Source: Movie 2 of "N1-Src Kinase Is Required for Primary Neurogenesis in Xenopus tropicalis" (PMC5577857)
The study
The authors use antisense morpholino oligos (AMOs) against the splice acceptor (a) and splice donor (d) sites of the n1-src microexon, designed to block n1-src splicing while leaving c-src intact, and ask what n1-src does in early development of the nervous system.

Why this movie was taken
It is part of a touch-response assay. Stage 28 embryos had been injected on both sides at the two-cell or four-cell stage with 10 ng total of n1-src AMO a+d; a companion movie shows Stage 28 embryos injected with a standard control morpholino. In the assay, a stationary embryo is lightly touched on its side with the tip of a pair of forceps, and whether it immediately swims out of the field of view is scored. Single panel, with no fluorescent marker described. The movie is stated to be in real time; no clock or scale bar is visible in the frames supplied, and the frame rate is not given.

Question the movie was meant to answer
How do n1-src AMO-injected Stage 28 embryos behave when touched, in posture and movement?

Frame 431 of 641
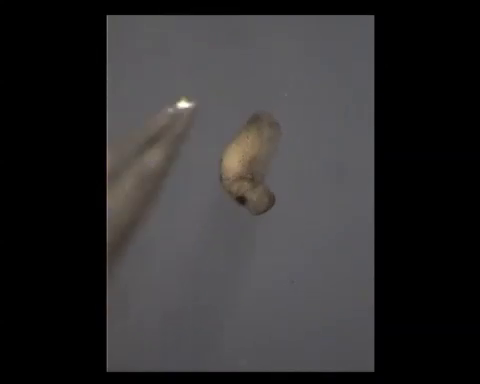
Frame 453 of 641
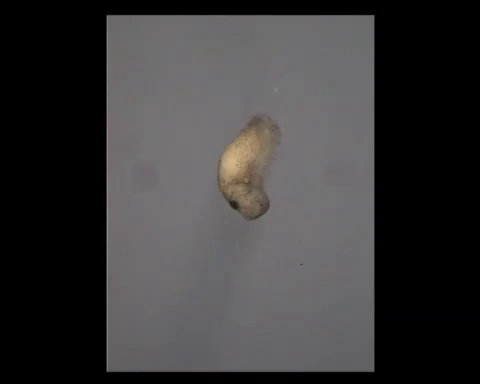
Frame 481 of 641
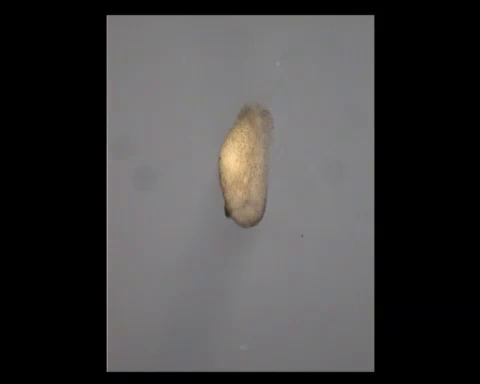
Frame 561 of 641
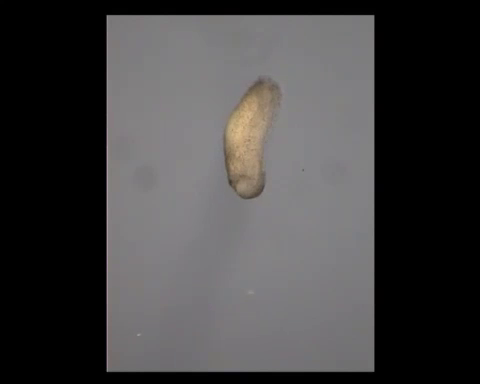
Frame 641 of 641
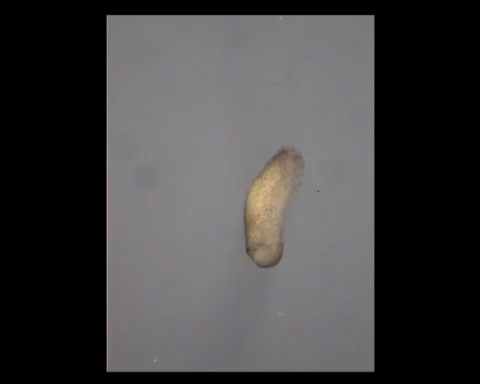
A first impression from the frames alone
A single touch episode is followed by a long train of slow flexures instead of escape swimming. Seen: the embryo is nearly straight and shows no flexure from 335 to 380. After the forceps cover its flank it folds toward the back (431), and flexures then recur for about 200 frames without it righting or leaving. Known: wild-type Xenopus swimming alternates sides many times per second and propels the embryo; slow coiling flexures belong to slightly younger embryos. Inference: touch may still reach motor neurons, but the network produces slow repeated bursts rather than swimming. The fault would then be in converting sensory input to a fast rhythm, not in muscle or in all motor output. A touch trigger is unproven, because the quiet baseline is short and spontaneous bouts are possible.

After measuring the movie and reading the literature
Touched morphant frog embryo makes slow repeated bends
After one forceps touch, one of two filmed frog embryos treated to block a brain-specific form of the Src enzyme lay on its side and made about eighteen slow bends instead of swimming away, as both control embryos did.

The tests that would settle cause could not be run: there is no matched untouched period, no dorsal view, no motor-nerve recording and no rescue. What follows is one touch episode in one embryo.

A touched stage 28 Xenopus embryo should coil, right itself and swim off. Both control embryos of Movie 1 do, leaving the field about 28 and 17 frames after first movement. Of the two n1-src morphants in Movie 2, the second is still from 335 to 381, is contacted at about 383, begins to fold at about 425 under the forceps, and keeps bending on its side until 641. Bend-angle variation rises from an SD of 1.3 degrees to 6.6-9.1, with 18 bends at a median interval of 12 frames; the count is 17-20 across thresholds. The first reader's observation stands. The other morphant shows only isolated bends, two of them in 71 frames with the forceps off.

The description 'toward the back' is uncertain. The embryo lies on its side, so left-right flexures would point toward or away from the camera. Bends at 433, 455 and 479 turn the cement gland to the viewer; those at 445, 467 and 489 do not. This suggests slow alternation, but strict order among six has a chance of 0.1. All twelve later bends have the second form, which could be one-sided flexure, co-contraction of both sides, or flexure with a slow roll.

The interpretation is partly supported. Muscle and motor output work, and delay from contact to movement (about 42 frames) lies between the two controls (about 54 and 37), assuming equal frame rates. A touch trigger is likely but unproven. Placing the fault only between sensory input and rhythm is not supported: the paper's in situ data show motor, inter- and sensory neuron columns all reduced. A delayed flexure programme, a struggling-like rhythm and a mechanical handicap remain open.

The phenomenon is in the source paper: the legend says such embryos remain horizontal with uncoordinated twitching, and Fig. 4E plots about 90% non-responders. The authors also propose delayed neurogenesis. What I did not find printed is the persistence and timing of the bends and their two forms. No clip of Movie 4 repeats the slow train; one of three bends repeatedly under repeated touching. This is a modest lead for re-analysis by dorsal high-speed video and paired ventral-root recordings with matched untouched periods, not a discovery.

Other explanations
(1) Spontaneous bout coinciding with touch, 20%. For: the first embryo makes 2 bends in 71 frames with forceps off, though after an earlier touch. Against: no true flexure in 335-381; at the later rate about 4 would be expected, Poisson about 0.02 (my arithmetic, invalid if bends cluster). (2) Struggling-like rhythm from about 45 frames of pressure, 15%. For: sustained contact; struggling is evoked by repetitive skin stimulation. Against: lasts 200 frames beyond contact; controls pressed for similar times swam. (3) Axial or mechanical handicap, 15%. For: short curved trunk, kinked tails at stage 41. Against: the bends themselves are slow. (4) Co-contraction of both sides, giving true bending toward the back as the first reader wrote, about 30% for the 12 late bends. For: all are concave dorsally; the first embryo bends the same way with its gland in profile. Against: gland brightness rises with bend (r 0.85), suggesting the head turns away from the camera, but this also fits roll. (5) Roll or dish motion mimicking bends, under 5%: late bend angle, length and area change together (r -0.83, -0.87). Rivals overlap and need not sum to 100.

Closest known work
Nearest: PMC5577857 (opened), same movie and phenotype; left as new are only the bend count, interval, persistence and two bend forms, in one embryo. PMC12369926 (opened at matched passages): later N1-SRC work, cites the abnormal touch response; no kinematics found. PMC6292811 (opened at matched passages): wild-type X. laevis hatchlings first flex 63-160 ms after trunk-skin stimulation, then swim alternating sides; no knockdown. PMC5494356 (opened at matched passages): struggling, evoked by 40 pulses at 30 Hz, a second rhythm in normal tadpoles. PMC3542422 (opened at matched passages): silencing one side soon stops fast swimming on both; bears on whether one-sided bending can persist. PMC8492062 and PMC7029186 (search abstracts only): zebrafish coiling-to-swimming transition. Classic descriptions of early Xenopus flexures were not found in the open corpus.

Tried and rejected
Simple colour segmentation merged forceps with embryo; redone with forceps excluded and position continuity. Cement-gland depth and fractional position were too noisy to class bends. Slow swimming from late displacement: not accepted, a speck co-moves in the large steps. Strict periodicity: not supported. Strict alternation as proof of left-right output: not accepted, chance 0.1. Resting gland brightness drifts from about 0.46 to 0.55, so a slow roll accompanies the bends. My first draft gave control exit as 13-27 frames; direct check gives about 28 and 17. Frame 1 looks like the second embryo (poster or splice) and was excluded.

